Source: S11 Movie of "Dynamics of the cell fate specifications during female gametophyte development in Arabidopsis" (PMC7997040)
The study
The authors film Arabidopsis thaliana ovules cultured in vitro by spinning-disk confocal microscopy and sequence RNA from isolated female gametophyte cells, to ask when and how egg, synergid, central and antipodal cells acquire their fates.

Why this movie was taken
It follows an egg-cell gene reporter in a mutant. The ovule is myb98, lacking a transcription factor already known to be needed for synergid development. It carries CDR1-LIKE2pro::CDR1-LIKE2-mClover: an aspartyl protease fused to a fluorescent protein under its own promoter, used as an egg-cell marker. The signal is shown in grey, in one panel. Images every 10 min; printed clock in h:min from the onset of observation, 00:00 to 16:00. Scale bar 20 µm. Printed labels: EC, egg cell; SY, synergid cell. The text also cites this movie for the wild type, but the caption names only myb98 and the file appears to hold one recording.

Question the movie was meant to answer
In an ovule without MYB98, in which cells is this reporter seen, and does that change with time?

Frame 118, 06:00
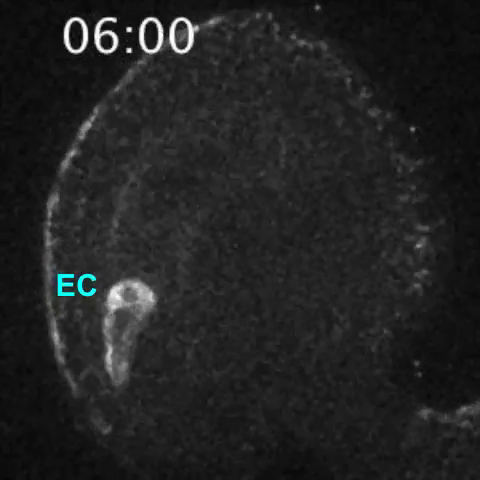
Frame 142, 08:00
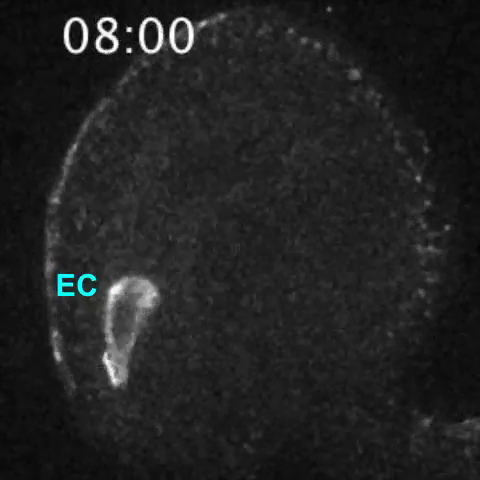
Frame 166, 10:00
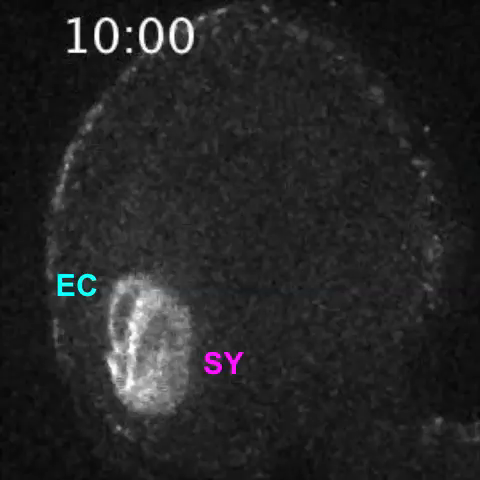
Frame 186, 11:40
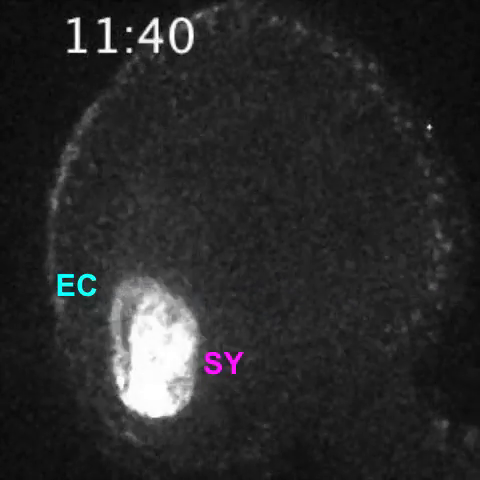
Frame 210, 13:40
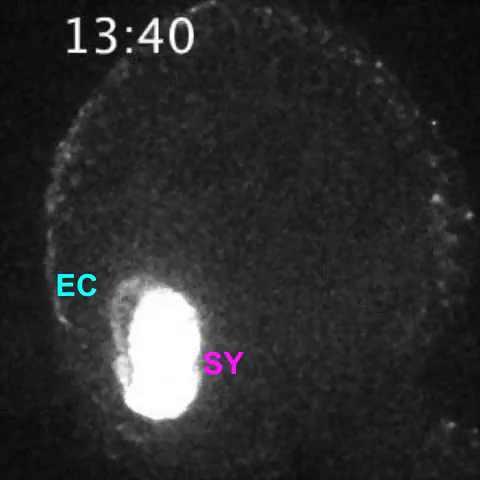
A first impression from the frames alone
One already separate synergid switches on the egg protease at least eight and a half hours after the egg, and rises steeply. Frames: the position beside the egg is dark from 00:00 to about 08:30, shows a faint haze by 08:40–09:00, is outlined at 09:30 and nears the egg's level by 10:00. Established: MYB98 drives much of the synergid programme. Inference: losing MYB98 does not make the cell an egg from cellularization. The long silence followed by a steep rise looks more like a repressive state failing, or a threshold being crossed, than a slow leak. What sets the delay is not explained: decay of an earlier repressor, a developmental clock, or a signal from the egg or culture conditions.

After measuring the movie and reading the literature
Mutant helper cell turns on egg gene late
In one filmed Arabidopsis ovule lacking MYB98, the place beside the egg stays dark for about eight and a half hours and then fills with an egg-cell protein within about three hours, which the source paper itself reports and illustrates from this same recording.

First, what could not be tested. The delay rests on one ovule. No second mutant recording of this reporter, no z-stack and no movie with two egg reporters in one cell is supplied, so frequency and cause of the delay are untested.

Each Arabidopsis embryo sac has one egg cell and two synergids, the helper cells that attract pollen tubes. MYB98 is a synergid regulator. Here an egg-cell protease reporter is followed in an ovule lacking it.

The observation is real in this ovule. The egg is already lit at 00:00. The place beside it follows neighbouring tissue until about 08:20, apart from a small upward drift, and first exceeds its own noise lastingly at 08:30. It gains 34 grey levels by 09:30 and 76 by 10:00, passes the egg flank between 10:00 and 10:30, and saturates near 12:00. Control tissue and egg flank hold roughly steady meanwhile, so rescaling does not explain it. Because the egg was lit before filming, 8.5 hours is a minimum.

Controls agree that the signal is ectopic. One wild-type ovule with CDR1L2 shows only an egg through 26.5 hours, and two other wild-type recordings are egg-only by eye. In myb98, egg markers enter a synergid in 3 of 3 other recordings. But in both SBT4.13 ovules the synergid lights with the egg or within roughly an hour and a half, and EC1.1 marks one synergid with the other dark, timing unmeasured. The long delay therefore belongs to this reporter, perhaps to this ovule. It is not shown to be when the cell turns egg-like.

So the first reader's interpretation is half right: this reporter is not on from cellularization, but another egg gene is early. Steepness does not reveal a failing repressor. Quadratic, cubic and, briefly, exponential growth all fit passably, and a promoter switched on at constant rate with a stable product would look similar (inference).

The source paper already contains the finding. Fig 7B shows this recording; the text states the 9.5 h lag, contrasts it with near-simultaneous SBT4.13 and argues for failed fate maintenance. Table 3 counts ectopic signal in 12 of 17 mutant and 0 of 14 wild-type ovules, without a delay for each. What I add is minor: earlier onset, a lower-bound lag, and the synergid overtaking the egg. Synergids taking egg fate in other mutants is established.

Two cautions: the title card says CDR1L1 while the caption says CDR1-LIKE2, and one panel cannot settle one versus two bright synergids.

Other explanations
Tests that would decide the mechanism cannot be run on these files: many ovules with both reporters, mRNA measurement, timed MYB98 restoration. So (1)-(3), which compete for cause only, have weak probabilities. (1) A repressive state fails or a threshold is crossed near 08:20. For: flat, then abrupt. Against: quadratic or cubic onset needs no threshold; baseline drifts slightly; n=1. About 30%. (2) Onset tied to stage, after egg maturation. For: the paper says so. Against: this ovule was not staged independently. About 40%. (3) Culture or light stress. For: the egg flank falls after about 12-13 h. Against: 3 of 3 wild-type recordings stay egg-only; a mutant-specific response is not excluded. About 10%. Other or mixed causes make up the rest.
Rivals to the observation: (4) the cell was positive outside the imaged depth or drifted into focus. Against: egg stays in place and in focus, signal fills a fixed outline gradually; Methods describe maximum-intensity projection but not for this movie by name, and no z-stack is supplied. About 5%. (5) Rescaling or egg glare. Against: flat control tissue and egg flank during the rise. Under 2% for the main rise, though glare may explain the drift before 08:00. (6) Transfer of protein from egg. Against: the synergid overtakes an egg flank that does not fall from 08:30 to 12:00. Under 5%; continued synthesis and transfer is not formally excluded.

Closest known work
Nearest, opened: PMC7997040, the source paper: same ovule, same lag, same contrast with SBT4.13. What is left as new is only the intensity curve, onset visible about an hour before the printed figure time, and the synergid overtaking the egg, all n=1. PMC6013762 (review, opened): amp1, eostre, lachesis and yucca1 yucca2 synergids acquire egg fate, egg fate perhaps a default state; different genes and no hour-by-hour onset in the passages read. PMC10200956 (opened): MYB98 starts at cellularization and is later restricted to synergids; no delayed egg-marker onset in the passages read. PMC7531801 (search abstract only, not opened): AMP1 and cell-fate maintenance.

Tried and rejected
Display rescaling, saturation, focus shift, egg glare and egg-to-synergid transfer were checked or weighed and rejected as the cause of the main rise. A pure exponential over the full window fits worse than the quadratic, so explosive growth is not supported; over 08:36-10:24 alone an exponential does fit well (doubling about 0.40 h, r2 0.985), so the growth law is not settled. Fixed boxes in S13 went against my reading of order: in the second ovule they give the synergid at 0:20 and the egg at 0:50, because the egg moved through the boxes; in the first they give egg -1:00 and synergid 0:00. The frames show egg about 0:00 and synergid haze about 0:50-1:20 in the second, both together in the first. SBT4.13 also climbs to the display ceiling in synergids, so a steep rise is not special to CDR1L. In S14 the converting synergid already looks grey in early frames, so EC1.1 may not be late; not measured. Decoded S10 and S13 keep every second frame. Literature searches found no other time-lapse of this reporter in myb98.

